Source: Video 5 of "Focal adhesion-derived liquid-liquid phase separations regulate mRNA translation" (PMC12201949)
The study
The authors study p130Cas, an adapter protein of integrin-mediated focal adhesions (the sites where a cell attaches to the matrix beneath it). It has long disordered regions. They express fluorescently tagged p130Cas in cultured cells and follow where it is and how it behaves over time.

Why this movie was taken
It is one of the two-colour recordings made to compare p130Cas with another focal adhesion protein in the same living cell. The cell expresses EGFP-p130Cas (green) and mCherry-FAK, focal adhesion kinase (red); places with both signals look yellow to orange. No drug treatment is stated. The caption does not name the cell type; related movies use NIH3T3 mouse fibroblasts freshly plated on fibronectin-coated glass. Imaging was by spinning disk confocal microscope. There is one merged panel, with the time printed in each frame, from 0 to 13 min at 1 min intervals. Scale bar 10 µm.

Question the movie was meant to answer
How are p130Cas and FAK distributed in the cell over time, and how does the behaviour of one compare with that of the other?

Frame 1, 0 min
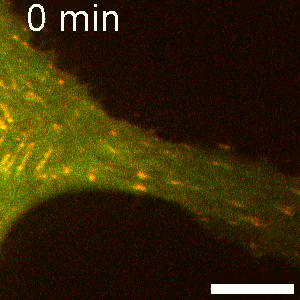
This cell grips its substrate through focal adhesions, where integrins bind matrix outside and link through adapters to contractile actin inside. FAK is a kinase recruited to these sites. In other work, FAK autophosphorylates and recruits Src, and Src phosphorylates the substrate domain of p130Cas, which then binds Crk and promotes Rac activation and protrusion. FAK can also bind the p130Cas SH3 domain directly, so the two might be expected to travel together. The disordered regions of p130Cas could also allow it to gather by many weak contacts; in vitro, phosphorylated p130Cas and FAK, mixed with their partners, enter a single class of droplets [PMC8791637]. Following both proteins tests whether they share structures and dynamics.

At the start, the cell is spread, with a broad arm leaving the cell body. Both proteins are concentrated in slender adhesions up to about 3 µm long, lying along the arm and obliquely in the body, probably parallel to local actin tension. Both also occupy compact, rounder spots about 1 µm across, several near the smooth concave edge, which is probably under contractile tension. These spots could be small adhesions or non-adhesion assemblies; one frame cannot tell. Both proteins also fill the cytoplasm, soluble pools available for exchange. Above that background, several adhesions in body and arm carry strong FAK but little p130Cas, although this depends on expression and display scaling.

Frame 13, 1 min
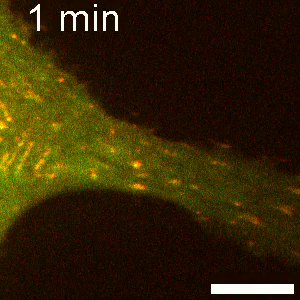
The two kinds of structure now behave differently: the slender adhesions stay anchored while the rounder spots are reorganised within a minute. The oblique adhesions in the body and most of those along the arm keep their places, as expected for integrin complexes clamped to matrix and loaded by actin.

Near the concave edge, one compact spot has faded almost into the cytoplasm. Its neighbour has lost about a quarter of its FAK contrast while its p130Cas is nearly unchanged, so the two proteins need not leave together. Farther along, a bright spot carrying both proteins now lies about 1.3 µm away from the concave edge, toward the arm's opposite margin, while a thin streak remains where it had been. The spot probably moved off a small adhesion it had overlain, although loss of one spot and assembly of another would look the same at this interval.

Either way, p130Cas and FAK relocate together there, suggesting a shared assembly less firmly anchored than an adhesion. This favours the non-adhesion reading for some spots; the elongated one at the edge, however, stayed put and may be an ordinary adhesion.

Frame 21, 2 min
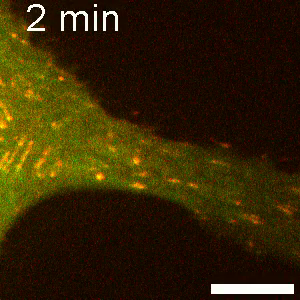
The cell is rebuilding p130Cas- and FAK-containing spots within a minute, while its adhesions barely move. Near the concave edge, where a spot had lost FAK, a compact, bright one about 1 µm across now sits roughly 0.8 µm farther toward the arm, with both proteins strongly concentrated in it. The bright spot farther along has shifted only about 0.4 µm and has lost about a third of its p130Cas contrast; its FAK is near the display limit, so a matching loss could be hidden.

The two proteins may be condensing together from the soluble pool, with weak multivalent contacts gathering them, but a spot moving in, small spots merging, or one rising into the confocal plane would look similar.

The proteins do not always arrive in step. A small new spot beside the oblique body adhesions carries FAK with hardly any p130Cas. One short arm adhesion nearly doubles its FAK in place while its p130Cas rises only slightly. In the oblique adhesion nearest the arm, p130Cas has thinned near the middle since the start while FAK persists on either side. FAK may therefore mark some structures before, or without, much p130Cas.

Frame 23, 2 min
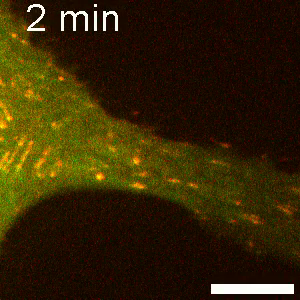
No biological time has passed: the clock still reads 2 min and this is the same recorded moment, so the unchanged p130Cas and FAK spots and adhesions are not evidence of stability.

The same moment does show one place where the two proteins seem to differ. Along the arm's upper margin, opposite the concave edge, a small streak with mostly FAK signal lies just outside the visible cytoplasm. It is probably an adhesion under a very thin margin or retraction fibre, where there is too little cytoplasm to add the diffuse signal of both proteins seen over the arm. Measured above its own surroundings, its p130Cas contrast is about a third of its FAK contrast, and adhesions inside the cell give about a third to a half. Its FAK-rich look therefore comes largely from the missing background; it is an ordinary adhesion in composition, and a low share of p130Cas is common to the adhesions of this cell.

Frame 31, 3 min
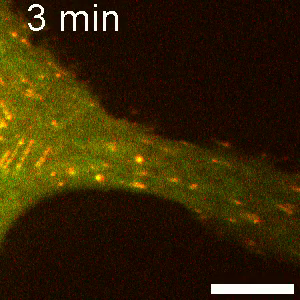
The cell keeps reorganising its compact spots while the adhesions hold. Beside the oblique body adhesions, the small FAK-rich spot has gone and a larger one carrying both proteins, about 1 µm across, now lies roughly 1.7 µm away toward the concave edge and the arm; another faint spot has appeared near that edge. A mobile assembly could have travelled and gathered p130Cas, but separate loss and assembly would look the same.

The bright spot in the arm has nearly doubled its p130Cas contrast since 2 min and shifted only about 0.4 µm. Its earlier dimming was therefore not progressive disassembly; renewed recruitment or movement through the confocal plane could explain the recovery. In the brightest spot near the concave edge, the two proteins look offset by about a quarter of a micrometre, perhaps because it moved between channel exposures, so this need not mean separate compartments.

The short arm adhesion that gained FAK by 2 min becomes more compact and gains a little more FAK, but not yet more p130Cas. The oblique adhesions keep their positions and orientation, as expected if matrix and actin constrain them.

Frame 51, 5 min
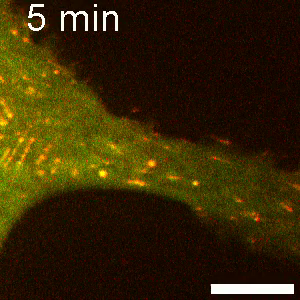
The cell now loads p130Cas into a structure that FAK already occupied. The short arm adhesion that gained FAK by 3 min becomes a compact bright spot without moving: its p130Cas contrast doubles by 4 min and rises further by 5 min, while its FAK grows by only about a quarter. FAK thus precedes p130Cas here by one to two minutes, as if an adhesion seeded a p130Cas-rich assembly.

The oblique body adhesion nearest the arm is losing continuity. Its FAK gap deepens by 4 min, leaving a compact patch and an upper remnant. The remnant keeps strong FAK but little p130Cas, so the two do not fragment equally; p130Cas may leave more readily, though local loss of tension or integrin linkage could underlie both.

The adhesion at the concave edge lengthens from about 1.6 to 2.2 µm, either by adding proteins along actin or because a small FAK-rich spot joins its end.

A spot near that edge brightened by 4 min, then largely faded by 5 min, p130Cas most, while its neighbour stayed bright; merger, disassembly or focal movement could explain this. The bright arm spot barely moved until 4 min, then appears about 1.5 µm farther out along the arm, again carrying both proteins, as a mobile shared assembly would.

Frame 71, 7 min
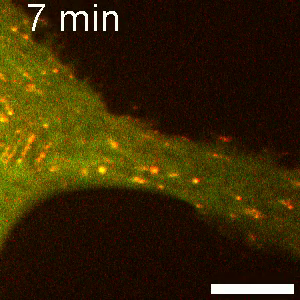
The cell is relocating some compact assemblies while p130Cas loading changes within structures that keep their FAK. Discounting a shared drift of about 0.3 µm, the bright arm spot shifts roughly 1.2 µm toward the concave edge by 6 min, then nearly stops. A fainter spot beside that edge seems to advance about 1.1 µm over both minutes, whereas the brightest spot barely moves. Intermittent tethering, cytoplasmic flow or motor-driven transport could explain this. A new small spot appears right at the concave margin at 7 min.

The moving arm spot loses more than half its p130Cas contrast at 6 min and recovers most of it by 7 min, while its FAK stays strong. No displaced p130Cas spot lies nearby, so sideways movement between exposures is an unlikely cause; unequal exchange or a change of height could be, and FAK near the display limit may hide a parallel dip.

The gap in the oblique adhesion nearest the arm persists, with strong FAK on both sides and little p130Cas in the upper part, whereas its neighbour slowly gains p130Cas. The concave-edge adhesion is already back to about 1.6 µm at 6 min, reversing its growth.

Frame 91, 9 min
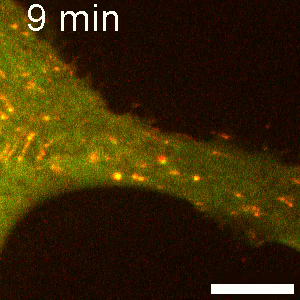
The cell continues to move or rebuild its compact assemblies while its adhesions stay in place, which strengthens the view that many of these spots are not anchored through integrins. By 8 min the brightest spot near the concave edge has dimmed. By 9 min a bright spot carrying both proteins sits next to the concave-edge adhesion, about 2 µm from the 7 min position, and a FAK-rich, p130Cas-poor one lies deeper in the body. Several similar spots lie close together, so travel, merger and new assembly cannot be told apart.

The arm spot, still until 8 min, then shifts about 1.4 µm away from the concave edge, leaving the short streak beside it in place.

The oblique adhesion next to the patchy one gathers a compact p130Cas focus, its p130Cas contrast rising by about half from 7 to 9 min while FAK hardly changes. An anchored adhesion can thus load p130Cas locally.

p130Cas and FAK separate by roughly half a micrometre in one spot at 8 min and by about 0.3 µm in the arm spot at 9 min. Movement between channel exposures could do this, but the arm spot's offset lies mostly across its path, so it is not demonstrated.

The arm's thin lower margin has begun to draw back by 9 min.

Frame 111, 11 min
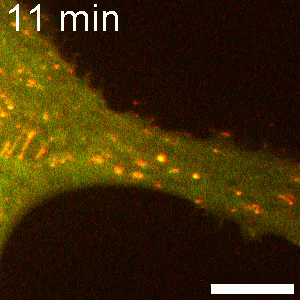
The arm's lower margin retracts while the adhesions hold. From 9 to 11 min it withdraws by about 0.5 to 0.9 µm at most points, and by up to about 1.7 µm at one, on either side of a point that carries a small FAK-containing spot and stays put. Contraction of the margin against a surviving adhesion is the likely cause. The concave edge behaves oppositely, having crept roughly 0.4 to 1.1 µm outward past the adhesions since the start.

The compact assemblies mainly change their p130Cas content. The arm spot stays close to its 9 min position, but its p130Cas contrast rises by more than half and the offset between the two proteins disappears. The spot beside the concave-edge adhesion loses about half its p130Cas by 11 min and lies about 0.4 µm farther from the edge. A FAK-rich spot between it and the oblique adhesions more than doubles its p130Cas at 10 min, then weakens and elongates. FAK changes far less in all three, although it is near the display limit there, so loss of FAK may be hidden. Closer to the oblique adhesions, one diffuse spot gives way to a streak at 10 min and a row of small spots by 11 min; fragmentation, separate assembly or focal movement could explain this.

The oblique adhesion nearest the arm is again a compact patch with a weak upper remnant, now poor in FAK too, whereas its neighbour remains continuous.

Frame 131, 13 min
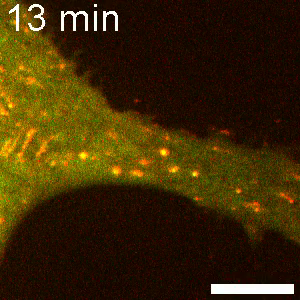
The cell ends the movie concentrating p130Cas at sites where FAK was already present. The spot between the oblique body adhesions and the concave-edge adhesion seems to move about 1.5 µm toward the cell body by 12 min, with little p130Cas. By 13 min a compact spot lies about 0.9 µm farther on and its p130Cas contrast has risen more than twofold, while FAK, near its display limit, rises slightly; the nearby row of small spots has thinned. Condensation or fusion of those spots could explain this, but separate assembly or focal movement remains possible. In the arm, a short adhesion that had stayed FAK-rich also becomes a compact spot within the last minute, its p130Cas more than doubling while FAK rises by about a tenth. The bright arm spot shifts only about 0.5 µm after drift correction.

The oblique adhesion nearest the arm regains both proteins across its gap and forms a nearly continuous streak of about 3 µm. This supports reversible occupancy along a persisting adhesion over permanent breakage. The concave-edge adhesion stays put.

One spot shows slightly offset p130Cas and FAK at 12 min but not clearly at 13 min. The two proteins share structures, but p130Cas loading changes more sharply than FAK.

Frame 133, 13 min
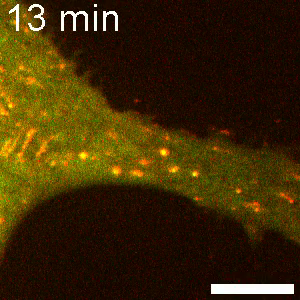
No biological time has passed: the clock still reads 13 min and the same moment is repeated, so the unchanged spots and adhesions say nothing about stability.

This last moment does suggest that p130Cas and FAK share structures in different proportions. Above local cytoplasm, the brightest compact spots show nearly as much p130Cas contrast as FAK, whereas most slender adhesions in arm and body show p130Cas at a half of FAK or less. The streak outside the upper margin has a similarly low share, so missing background cannot explain the difference. Spots may hold relatively more p130Cas, perhaps through its multivalent contacts, while integrin-linked complexes retain FAK. A companion recording with paxillin shows the same pattern, with round p130Cas-rich spots beside paxillin-rich adhesions. FAK saturates the display in the brightest spots, which exaggerates their p130Cas share, and only calibrated channels could give true ratios. The adhesion that now carries a p130Cas-rich focus shows that the two classes grade into each other.

Across the movie, the two proteins share mobile spots and comparatively stationary adhesions, but p130Cas comes and goes more sharply than FAK; what the spots are made of remains unresolved.

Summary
This cell grips its substrate through focal adhesions, where integrins link matrix to actin. It concentrates p130Cas and FAK in these slender structures and in compact spots about 1 µm across, and both proteins also fill the cytoplasm. Once a shared drift of about 1.7 µm is discounted, most slender adhesions hold their places from 0 to 13 min, as expected of integrin anchorage. They are not static: the oblique body adhesion nearest the arm loses p130Cas near its middle by 2 min, has a clear FAK gap from 4 min, and refills by 13 min; its neighbour gains a lasting p130Cas focus by 9 min.

Many spots are rebuilt or shift within one or two minutes. If the bright arm spot is one object throughout, it ends about 3 µm from where it began, pausing between moves. Loose tethering and multivalent assembly could explain this, but transport, fusion and movement in focus remain possible.

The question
P130Cas and FAK occupy the same adhesions and spots from 0 to 13 min, and spots carrying both relocate (0 to 1, 4 to 5, 8 to 9 min). Their amounts do not simply follow each other. Above local cytoplasm, p130Cas is about a half of FAK or less in most adhesions but close to FAK in loaded spots. p130Cas also changes more sharply: it follows FAK by one to two minutes in one arm adhesion (2 to 5 min), dips in the arm spot at 6 min, and more than doubles in two FAK-containing structures from 12 to 13 min. FAK saturates the display in the brightest spots, so some parallel changes may be hidden, but two arm adhesions and the oblique neighbour show the difference with unsaturated FAK. Small offsets between the proteins at 3, 8, 9 and 12 min may reflect movement between channel exposures, which is not proven. Lags under a minute, molecular exchange and direct binding cannot be judged.

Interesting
1. A faint arm streak gains FAK by 2 to 3 min, then p130Cas, and is a compact spot from 4 to 5 min that stays put through 13 min; a second arm adhesion does the same at 13 min. A FAK-containing adhesion may seed a p130Cas-rich assembly, and the companion recordings describe such spots leaving and rejoining adhesions. Confidence is moderate. Image integrin or paxillin with faster z-stacks or TIRF, and photobleach single spots.

2. The arm's thin lower margin retracts by roughly 1 to 2 µm, mostly between 7 and 11 min, leaving concave edges on either side of a point that carries a small spot and does not move. A surviving adhesion probably pins the membrane against contraction. Meanwhile the body's concave edge creeps 0.5 to 1.4 µm outward past the adhesions. The movements are fairly certain, the causes less so. Ablate that point or inhibit myosin, with traction force imaging.

3. The oblique adhesion loses p130Cas near its middle while FAK persists on either side, then regains both across its gap. p130Cas may be the more loosely held partner there. Confidence is low to moderate, because focus could contribute. Image integrin, p130Cas and FAK together by TIRF.

